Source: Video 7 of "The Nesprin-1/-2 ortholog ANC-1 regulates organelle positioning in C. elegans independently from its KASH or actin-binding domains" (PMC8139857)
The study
The authors use live imaging and gene editing in C. elegans to ask what ANC-1, a very large protein related to mammalian Nesprin-1 and -2, does for nuclei and other organelles. They work in hyp7, a giant syncytium with 139 nuclei that makes up most of the adult hypodermis.

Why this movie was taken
It is the mutant half of a pair, with a matching wild-type movie (Video 6), used to follow mitochondria in hyp7. The animal is an anc-1(e1873) null mutant, described in the caption as a young adult (the related still-image figure used L3 animals). Green is mitoLS::GFP, a mitochondrial marker driven by the col-10 promoter. Single panel, one channel. Images were taken every 0.1 s; the caption says for 10 s, but the printed clock runs from 0 to 4.9 s in the usable frames. Scale bar 10 µm.

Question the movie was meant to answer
How are mitochondria arranged in hyp7 of a worm lacking ANC-1, and how do their shapes and positions, including relative to one another, behave over a few seconds?

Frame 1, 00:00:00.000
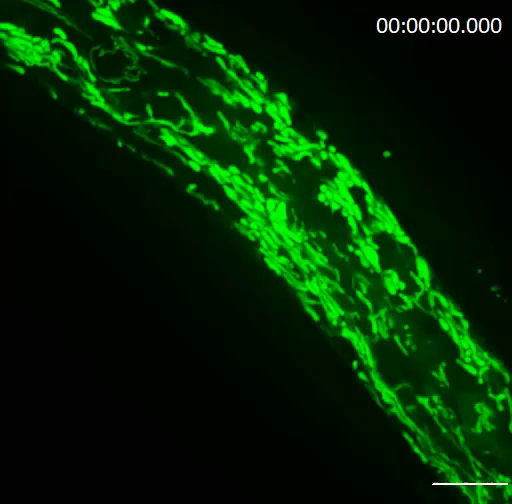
The hypodermis seen here is mostly hyp7, a syncytium wrapping the worm beneath its cuticle, in which many nuclei share one cytoplasm with mitochondria, ER and lipid stores. Body bending constantly strains that cytoplasm, so its organelles need mechanical support to keep their places. ANC-1 is known from other work to help: its KASH domain sits in the nuclear envelope and ER, its N terminus can bind actin, and most of its bulk is a long, repetitive cytoplasmic region. Earlier studies found both nuclei and mitochondria poorly anchored without it. This null animal tests whether mitochondria then lose their arrangement and drift relative to one another.

At the start, mitoLS::GFP shows the mitochondria unevenly distributed. They crowd into thick bands along both flanks, many roughly parallel to the body axis, while the region between holds isolated clumps and mitochondria-poor gaps. Their shapes are mixed: thin tubules, short rods and rounded bodies, plus a loose ring of fine tubules toward one end. The gaps may be occupied by unlabelled nuclei or other organelles, or be places where hyp7 leaves the focal plane. Clumping fits lost anchorage, but one frame cannot separate it from normal regional variation, nor show whether anything is moving.

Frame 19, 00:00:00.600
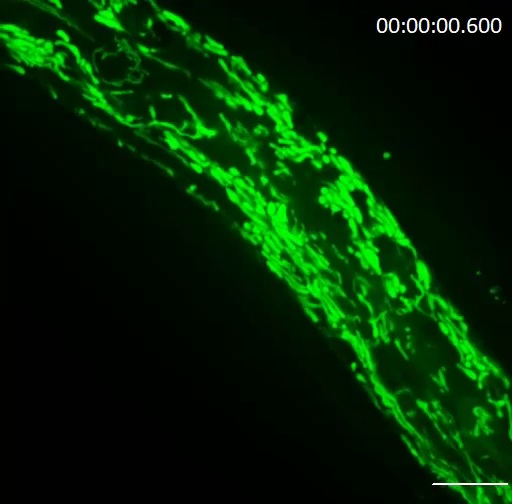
Over this first 0.6 s the hypodermis is being gently strained, and its mitochondria are mostly carried along with it rather than travelling individually. Mitochondria in the inner bands and central region shift by roughly half a micron, largely along the body axis, with the direction differing slightly between the two ends of the view, as a slight bend or body movement would produce. Clusters, the ring of fine tubules and the V-shaped pair in a sparse region all keep their shapes and close neighbours, with no clear fusion, fission or escape from a clump.

The movement is not quite uniform. The sparse row along the outermost flank barely moves while mitochondria just inside it slide past. This could be early shear within poorly anchored cytoplasm, but the row may lie at another depth or in a different part of the hypodermis. Motor transport is an unlikely main cause, because many mitochondria move together. So far, the null mutant shows displacement without local scrambling.

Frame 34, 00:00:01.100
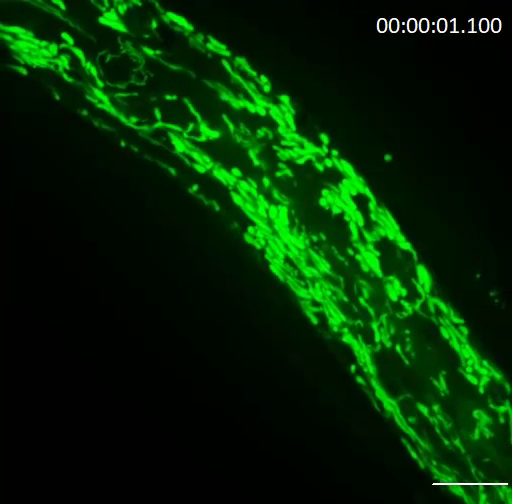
The hypodermis keeps sliding in the same direction, away from the ring end, at roughly 1-2 µm/s, and its mitochondria travel as a connected population. The fine-tubule ring and neighbouring bands advance about 0.6-0.7 µm toward the middle of the view. At the opposite end, the V-shaped pair moves about 0.5 µm, following the curving body axis, while a forked group at the edge of the outer flank moves about 0.9 µm. That pattern fits slight body movement better than motor-driven transport. Small spots outside the body outline shift about 0.3 µm in a similar direction, so some of this may be movement of the whole animal or preparation.

The outermost row weakens the case for local shear: its part near the ring now shifts with its neighbours, while its far end stays nearly still. Uneven bending or a difference in depth could explain this as easily as poor anchorage.

Clumps, tubule shapes and mitochondria-poor gaps persist, with no clear fusion, fission or neighbour exchange. Even without ANC-1, mitochondria are probably still held together locally by crowding, cytoplasmic viscosity or remaining cytoskeletal links, at least under this mild strain.

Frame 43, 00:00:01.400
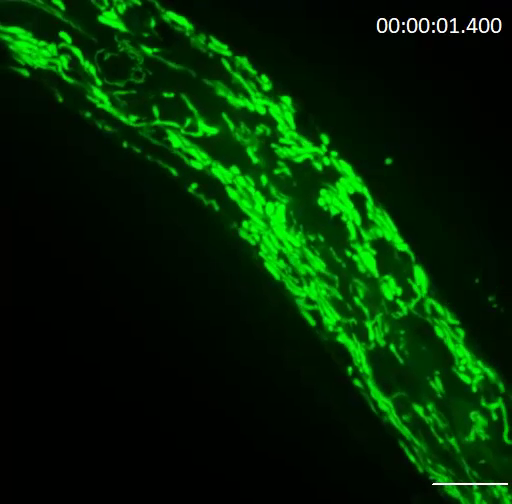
The hypodermis's inner contents reverse and begin to slide back toward the ring end, while the layer nearest the body edge keeps going the other way. The rods of the thick inner-curve band move about 0.7 µm ringward in 0.3 s and the fine-tubule ring about 0.3 µm, whereas the ring end of the sparse outermost row beside them moves about 0.5 µm the opposite way. These neighbours are therefore offset by about 1 µm. This revives the case for shear between mitochondrial populations, although the row could still lie at another depth or in another part of the hypodermis.

The same split opens on the outer flank: the forked group slides about 0.7 µm ringward, while the irregular cluster beside it moves only about 0.1 µm along the body. At the same time the far end swings about 0.5 µm toward the inner curve. Debris outside the animal shares that sideways swing, so it is probably movement of the whole worm, with a slight deepening of its bend. The debris does not share the ringward slide, which must arise inside the animal.

Within each group, clusters and tubules keep their shapes and neighbours. Poor anchorage, if it acts here, shows as groups sliding past each other rather than as mitochondria scattering individually.

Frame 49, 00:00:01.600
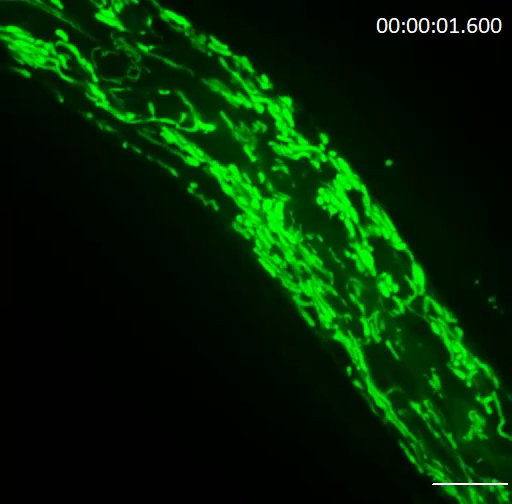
The ringward slide speeds up through most of the hypodermis, and along the inner curve the thick mitochondrial band moves roughly 0.7-1 µm in 0.2 s. The sparse row beside it stays essentially fixed, as does the outer-curve flank beside the ring. The Y-shaped tubule next to the ring moves about 0.8 µm, the central clump and the fine-tubule ring about 0.5 µm. So many mitochondria moving together in a graded pattern again points to dragged cytoplasm rather than motor transport. It also strengthens the case for shear, although the row's depth and compartment remain uncertain.

The outer flank is shearing too. The forked group at its far end moves about 1.1 µm while the irregular cluster beside it shifts about 0.2 µm. The lower end of the looped cluster moves about 0.9 µm and its upper end only 0.3 µm, so the cluster is beginning to shorten.

The band is also deforming internally. Its rounded clump at the body edge travels about 1 µm and the tubules farther along about 0.3-0.6 µm, and dark gaps between its rods become clearer. Mitochondria are probably being pulled slightly apart in weakly anchored cytoplasm, though a small focus change could also open such gaps. Most local neighbours persist, with no clear fusion or fission.

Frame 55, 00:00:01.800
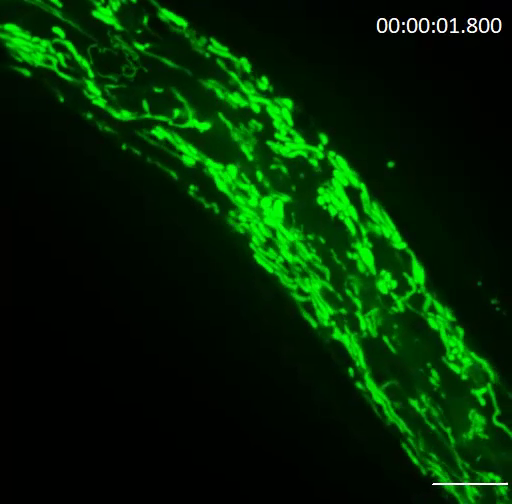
The hypodermis keeps deforming at a similar or slightly higher rate, and its mitochondria are being pulled apart more within the thick inner-curve band. The leading rods, nearest the Y-shaped tubule beside the ring, slide about 1 µm ringward and the rounded body-edge clump about the same. The bright central clump shifts only a few tenths of a micron. Beads at the very edge of the body farther along creep about 0.3 µm the opposite way, as debris outside the worm does, so they may belong with the body wall. The Y-shaped tubule slides about 0.9 µm and the fine-tubule ring about 0.6 µm past a nearly stationary outermost row.

At the far end of the outer flank, the shear between the forked group and the irregular cluster widens. The fork and its long hooked tubule move about 1.3-1.5 µm, while the irregular cluster barely follows. The looped cluster ahead of them goes on shortening. Such uneven motion between close neighbours suggests weak mechanical coupling, as expected without ANC-1, although depth differences and a slight focus change could contribute. Most mitochondria keep recognisable shapes, with no clear fusion or fission, so passive strain remains likelier than active transport.

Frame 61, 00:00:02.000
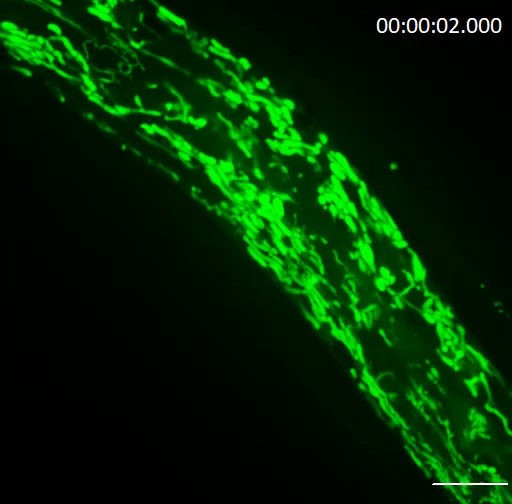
The slide approaches its fastest, and mitochondria along more of the hypodermis are drawn toward the ring end. In the inner-curve band, tubules past the central clump now move about 1 µm and the leading rods about 1.3 µm, while the central clump itself again moves less than half a micron. The sparse outermost row stays almost fixed near the ring and creeps slightly the other way farther along, together with edge beads and outer debris, as the band is drawn past it.

The clearest relative motion is at the far end of the outer flank. The forked group shifts about 1.6 µm and the hooked tubule about 2 µm, while the irregular cluster beside them stays put. The hooked tubule's speed, near 10 µm/s, is probably too fast for ordinary motor transport, so cytoplasm is likely being dragged through the body as the worm moves. The worm's outline is, if anything, becoming slightly straighter, so a deepening bend is not an obvious driver.

The fork and hook stay recognisable, with no clear fusion or fission. Their slip past neighbours fits weak anchorage without ANC-1, though differences in depth or compartment remain possible.

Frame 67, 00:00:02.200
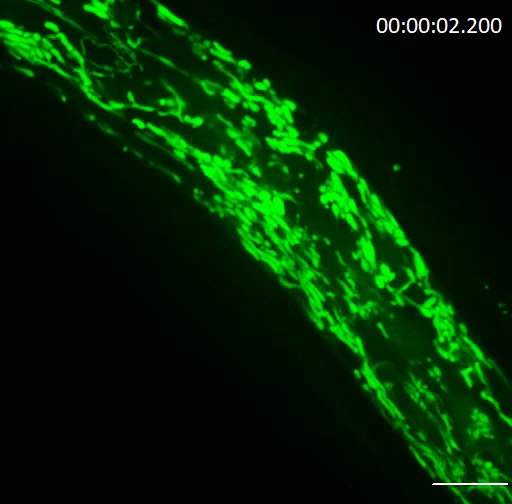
The hypodermis is still being sheared along the body, and its mobile mitochondria bunch up against slower neighbours as well as pulling apart. On the outer flank, the forked group and hooked tubule slide another 1.5 µm or so toward the ring end. The lower part of the looped cluster ahead of them follows by about 1.2 µm, but its upper part and the branched tubule beyond move only 0.2-0.4 µm. The cluster, already shortening, is now about two-thirds of its length at 1.4 s and its loops close up. In the interior, a comb of short rods also flattens into a denser clump. Tilt or a focus change could contribute, and closer packing is not evidence of fusion.

The inner-curve band keeps stretching: its leading rods advance about 1.2 µm while the bright central clump stays almost in place. The irregular cluster and outermost row instead shift slightly the opposite way, as debris outside the animal does. They may therefore be tied to the body wall or lie in another layer, so slip past them is not by itself proof of lost ANC-1 anchorage. The simultaneous stretching and bunching among mobile mitochondria is better support for weakly coupled cytoplasm.

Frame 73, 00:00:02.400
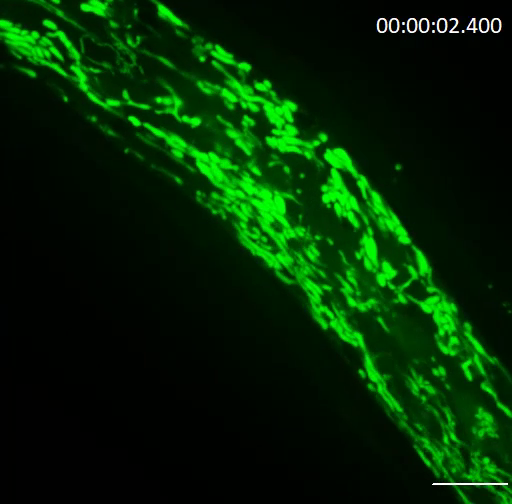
The hypodermis's contents still slide toward the ring end, but the sliding is running out. The forked group now moves about 0.8 µm and the hooked tubule about 1 µm, down from roughly 1.5 µm over the preceding interval, with the fork slowing more in the second half. Leading rods in the inner-curve band slip only about half a micron, probably because the driving force is easing.

The distortion has not recovered. The bright central clump stays almost in place, so the front of the inner band lengthens by about another half micron. On the outer flank, the looped cluster's lower end closes slightly more on its upper part. The irregular cluster, branched tubule and outer debris share a sideways shift of about half a micron toward the outer flank, so that component is probably whole-animal movement; stretching and bunching remain the firmer signs of weak coupling. Most mitochondria stay recognisable, without clear fusion or fission.

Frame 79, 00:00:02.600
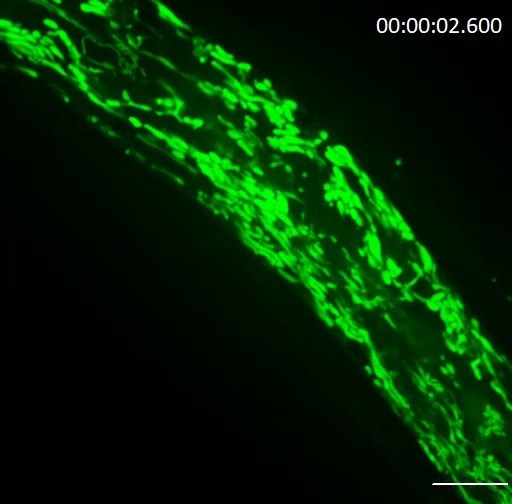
The cytoplasm has stopped dragging mitochondria toward the ring end, and the hypodermis now mainly swings as one piece. Its far half shifts sideways toward the outer flank by about 1 µm, while the ring end barely moves. Debris beside the worm also moves by 0.7-1 µm in a similar pivoting pattern, so much of this is probably movement of the whole animal.

In the first 0.1 s, the forked group follows this drift closely, so its own slide has stalled. In the second, it moves nearly 1 µm away from the ring end relative to the debris, with the looped cluster and the Y-shaped tubule beside the ring going roughly the same way. The internal flow is therefore reversing while the body is still swinging outward; the reversal of the mitochondria does not wait for the body to swing back.

The forked group regains only a few tenths of a micron relative to the irregular cluster, and the looped cluster remains compact. Return is therefore only beginning, so the mitochondria's capacity to regain their positions without ANC-1 is untested. No clear fusion or fission accompanies the reversal.

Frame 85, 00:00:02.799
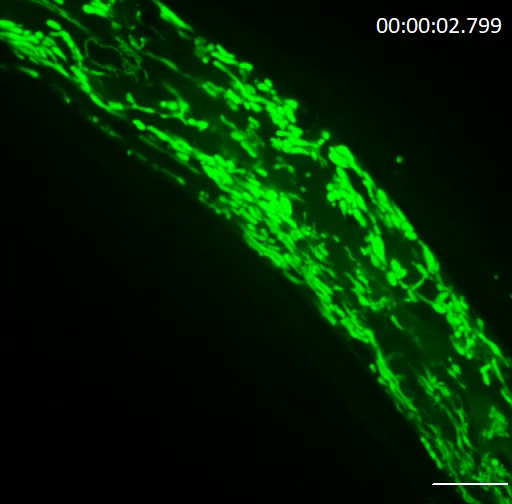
The hypodermis's contents now clearly slide back away from the ring end, and the mitochondria dragged farthest return fastest. The forked group moves about 1.4 µm, while the irregular cluster beside it shifts only 0.5-0.6 µm and debris outside the worm drifts about 0.4 µm in a different direction, so whole-animal movement cannot account for it.

The looped cluster starts to re-extend: its lower end retreats by about 1.2 µm, but its upper part and the adjoining branched tubule by only about half to 0.7 µm. The leading inner-band rods and central clump also shift by about half a micron the same way, while the outermost row moves less.

The curve of the worm's outline hardly changes while this happens. Residual cytoskeletal links or cytoplasmic elasticity could drive the return, or a reversal of whatever body movement drove the slide, so lacking ANC-1 does not leave these mitochondria free-floating. Recovery remains partial, since the forked group had earlier slid more than 5 µm. No clear fusion or fission occurs.

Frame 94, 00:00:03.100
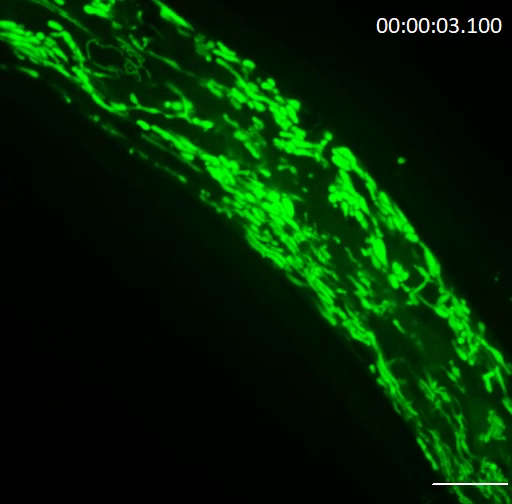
The return continues at a slower pace, with the hypodermis letting its displaced mitochondria drift back rather than snapping them into place. The forked group moves about 1 µm farther from the ring end in 0.3 s, roughly half its previous speed. The far end of the worm meanwhile begins to swing back toward the inner curve, carrying the irregular cluster about half a micron that way, so these neighbours again slip past each other. Nearby debris shifts only about 0.2-0.3 µm, which makes whole-animal drift a poor explanation.

The looped cluster lengthens further, its lower end retreating by about 0.9 µm and its upper part by less. The ring, inner-band rods and central clump creep only about 0.3-0.4 µm, with little internal change.

The forked group has regained about a quarter of its earlier slide past the irregular cluster. This lag fits viscous, weakly coupled cytoplasm, although the force acting on it is not visible. The return accompanies a slight re-curving of the body rather than straightening. No clear fusion or fission appears.

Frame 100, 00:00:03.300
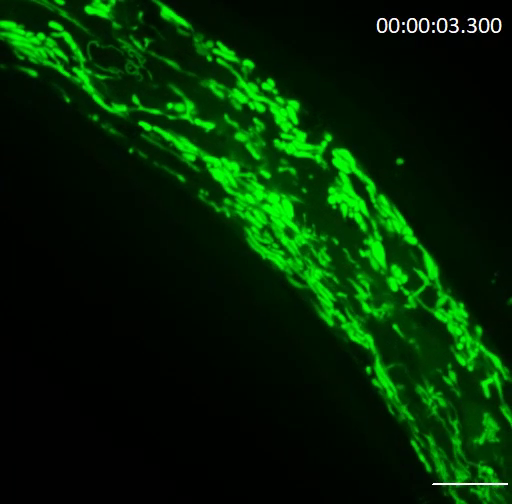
The hypodermis swings toward the inner curve while its displaced mitochondria keep sliding back underneath that motion. Mitochondria move more sideways with distance from the ring end: the fine-tubule ring and the front of the inner band shift only about 0.2-0.3 µm, while the irregular cluster and the tubules opposite it on the inner flank swing roughly 0.8 µm. Debris near the far end moves about 0.5 µm in a similar direction, so part of this is probably whole-animal pivoting.

The internal slip has not faded. The forked group moves about 0.9 µm and the lower looped cluster about 0.8 µm, partly away from the ring end, whereas the irregular cluster moves almost purely sideways. Fork and cluster thus slip another 0.7 µm past each other in 0.2 s, at least as fast as in the previous interval; the branched tubule moves about half a micron. Elastic return of weakly coupled cytoplasm could explain this, as could uneven body movement or differences in depth.

The mitochondria otherwise keep their shapes and local groupings, without clear fusion or fission. That whole groups keep moving together again favours passive dragging over motor transport.

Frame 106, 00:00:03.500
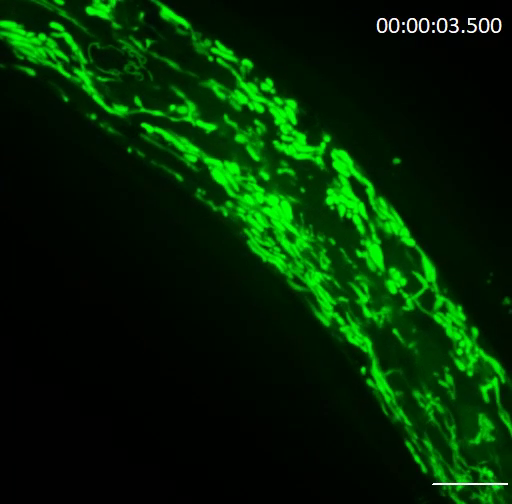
The hypodermis is still letting mitochondria slide back while the whole worm pivots slightly toward its inner curve. The irregular cluster, the inner-flank tubules opposite it and debris outside the animal all shift roughly 0.4-0.7 µm, mostly that way, so this component is mostly whole-animal movement. The forked group shares the sideways part but also moves about half a micron away from the ring end, so it slips nearly 1 µm past the irregular cluster, the fastest relative return since the first 0.4 s of the reversal.

The looped cluster keeps re-extending: its lower end retreats by roughly 0.7 µm, while its upper part and the branched tubule share the sideways swing but move little along the body. The leading inner-band rods also slide about half a micron away from the ring end, past an outermost row creeping the other way, slightly reversing that band's earlier stretch.

Such staggered return suggests elastic or remaining cytoskeletal coupling that is weak and uneven, although body movement could also drive it; the outline is not straightening here. No clear fusion or fission appears.

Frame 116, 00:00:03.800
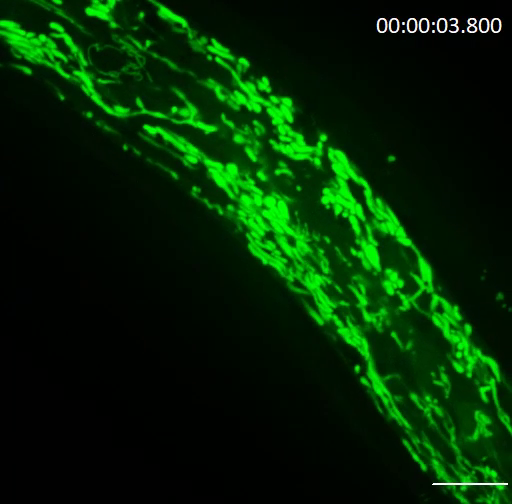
The body edge of the worm slides toward the ring end while most mitochondria inside the hypodermis stay behind, so the two keep shearing past each other. Debris outside the animal moves about 0.8-0.9 µm, mainly along the body, and the outermost row, edge beads and outer-flank edge near the ring shift 0.4-0.7 µm in much the same direction. The fine-tubule ring, leading inner-band rods and central clump move only a few tenths of a micron. Relative to the outermost row, the leading rods have therefore slipped almost 1 µm away from the ring end, partly undoing the earlier stretch.

The irregular cluster travels about 0.7 µm with the body edge while the forked group hardly moves along the body, so they slip about another 0.7 µm past each other; the looped cluster lengthens slightly. The row's match with the debris suggests it is tied to the body wall or lies in another layer, so stillness in the image alone did not mean rest in the hypodermis. Weak elastic coupling could drive this return, or simply the wall moving over slower cytoplasm. Clumps keep their shapes, without clear fusion or fission.

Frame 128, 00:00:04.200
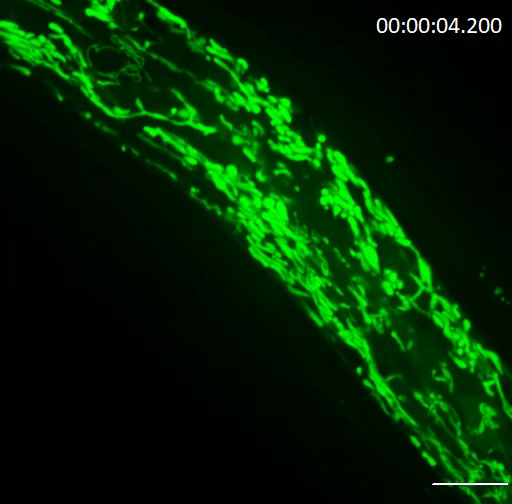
The backward sliding of mitochondria has nearly stopped, and the end of the worm far from the ring now swings back toward its outer flank, probably because body-wall muscle is changing the bend. At that end, the irregular cluster and the inner-flank tubules opposite it move about 1.3 µm and the forked group about 0.9 µm, fairly steadily through the interval. The Y-shaped tubule beside the ring, central clump and fine-tubule ring hardly move. Nearby debris shifts only about 0.2-0.4 µm and not in the same direction, so the worm itself is changing shape and its outline straightens slightly.

The motion is mostly sideways and grows toward the far end. The fork and irregular cluster slip past each other much less than during the earlier slide, and the looped cluster stays extended. Even without ANC-1, mitochondria can therefore move together when their cytoplasm is swung rather than sheared along the body. The fork looks narrower, probably from tilt, and no clear fusion or fission occurs.

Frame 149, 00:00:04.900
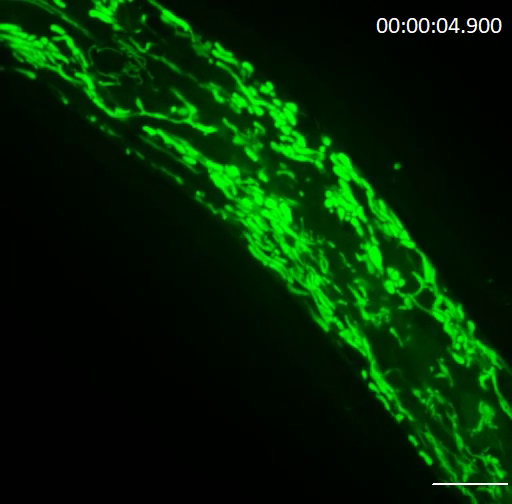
The hypodermis is starting to shear again, gently, as its inner bands lag behind the moving body edge. The outermost row slides about 0.7-0.9 µm away from the ring end and debris outside the worm moves about 1.3 µm in the same direction. The Y-shaped tubule and inner-band rods near the ring stay almost still, the ring moves about 0.2 µm and the central clump about half a micron. Relative to the row, the inner band has slipped in the sense of the original drag.

The outer flank repeats its earlier behaviour on a smaller scale. The forked group moves about 1 µm ringward and the looped cluster's lower end about 0.7 µm, while the irregular cluster shifts only about 0.2 µm; the looped cluster shortens again. The swing at the far end has largely stopped.

Clumps and gaps persist without clear fusion or fission; blurring of the central clump is probably a focus change. Over these 4.9 s, the null mutant's mitochondria slide, stretch and bunch as loosely coupled groups under body movement, rather than scattering individually. Attributing that looseness to lost ANC-1 needs wild-type worms under the same strain, because depth and strength of body movement also affect slip.

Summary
Hyp7 is a single large cytoplasm that the worm's movement continually strains, so its organelles must be held in place. ANC-1, which this null animal lacks, is thought to provide part of that support. From 0 to 1.1 s the mitochondria, unevenly clumped into flank bands, mostly shifted together, away from the ring end. From about 1.2 s the interior reversed and slid ringward, while the outermost row, irregular cluster and debris outside the worm did not. The inner-curve band stretched and the looped cluster compacted from about 10 to 5.5 µm. The forked group slipped roughly 7 µm past the irregular cluster between 1.2 and 2.4 s, reaching speeds better explained by dragged cytoplasm than by motor transport. The slide stalled near 2.5 s and reversed until about 3.7 s, regaining somewhat more than half of that slip. A small new ringward slide followed by 4.9 s. Some coupling probably remains. The body outline changed little, straightening slightly during the main slide and re-curving during much of the return, so a simple bend and its relaxation do not explain the sequence. I saw no clear fusion or fission.

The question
The movie answers this largely. Without ANC-1, hyp7 mitochondria are unevenly distributed: dense flank bands, clumps and mitochondria-poor gaps, with rods, rounded bodies and thin tubules (0 s). Over seconds, individual shapes mostly persist while groups slide, stretch apart and bunch. The forked group and irregular cluster show this best: similarly spaced at 0 and 1.6 s, far apart at 2.4 s, and only partly restored at 3.7 and 4.9 s. In the wild-type Video 6, mitochondria are more evenly spread, many in rows along the body. There the animal also drifts about 1.5 µm over 4.9 s, but patches within about 6 µm of each other change relative position by only about 0.2 µm (99% below about 0.6 µm). The same measure here reaches a median of about 1 µm, and nearly 5 µm at the extreme, at 2.5 s. That supports weak anchorage, with displacement of groups rather than individual scattering. It is one animal of each kind, and the wild-type worm moved more slowly, so matched strain is still needed before all of the difference is assigned to lost ANC-1.

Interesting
1. The fine-tubule ring surrounds an unlabelled space about 6 µm wide. It is distorted at 2.4 s and recognisable again by 3.3 s. It may encircle a nucleus, which would suggest mitochondria keep a perinuclear arrangement without ANC-1. Confidence is low, since focus may have changed. Test: add a nuclear marker and image volumes.

2. The displaced mitochondria return incompletely, and they reverse about 0.3 s before the far end of the body swings back. hyp7 cytoplasm may be viscoelastic, with residual links from microtubules, intermediate filaments or ER, or it may flow as the body wall moves the other way. I am fairly confident of the partial return, but not of its cause. Test: apply controlled stretch to paralysed wild-type and mutant worms, track body-wall markers, and deplete each filament system.

3. The sparse outermost row often moved with debris outside the worm rather than with the adjacent inner band, which slid more than 5 µm past it. It may be held to the body wall independently of ANC-1, or lie in another cell or layer. Over the muscles, hemidesmosomes cross the epidermis and tie it to the cuticle, whereas the lateral epidermis lacks them [PMC10010689], so attachment differs around the body. Confidence is moderate for the differing motion, low for the explanation. Test: image in depth with hyp7-membrane and muscle-attachment markers.

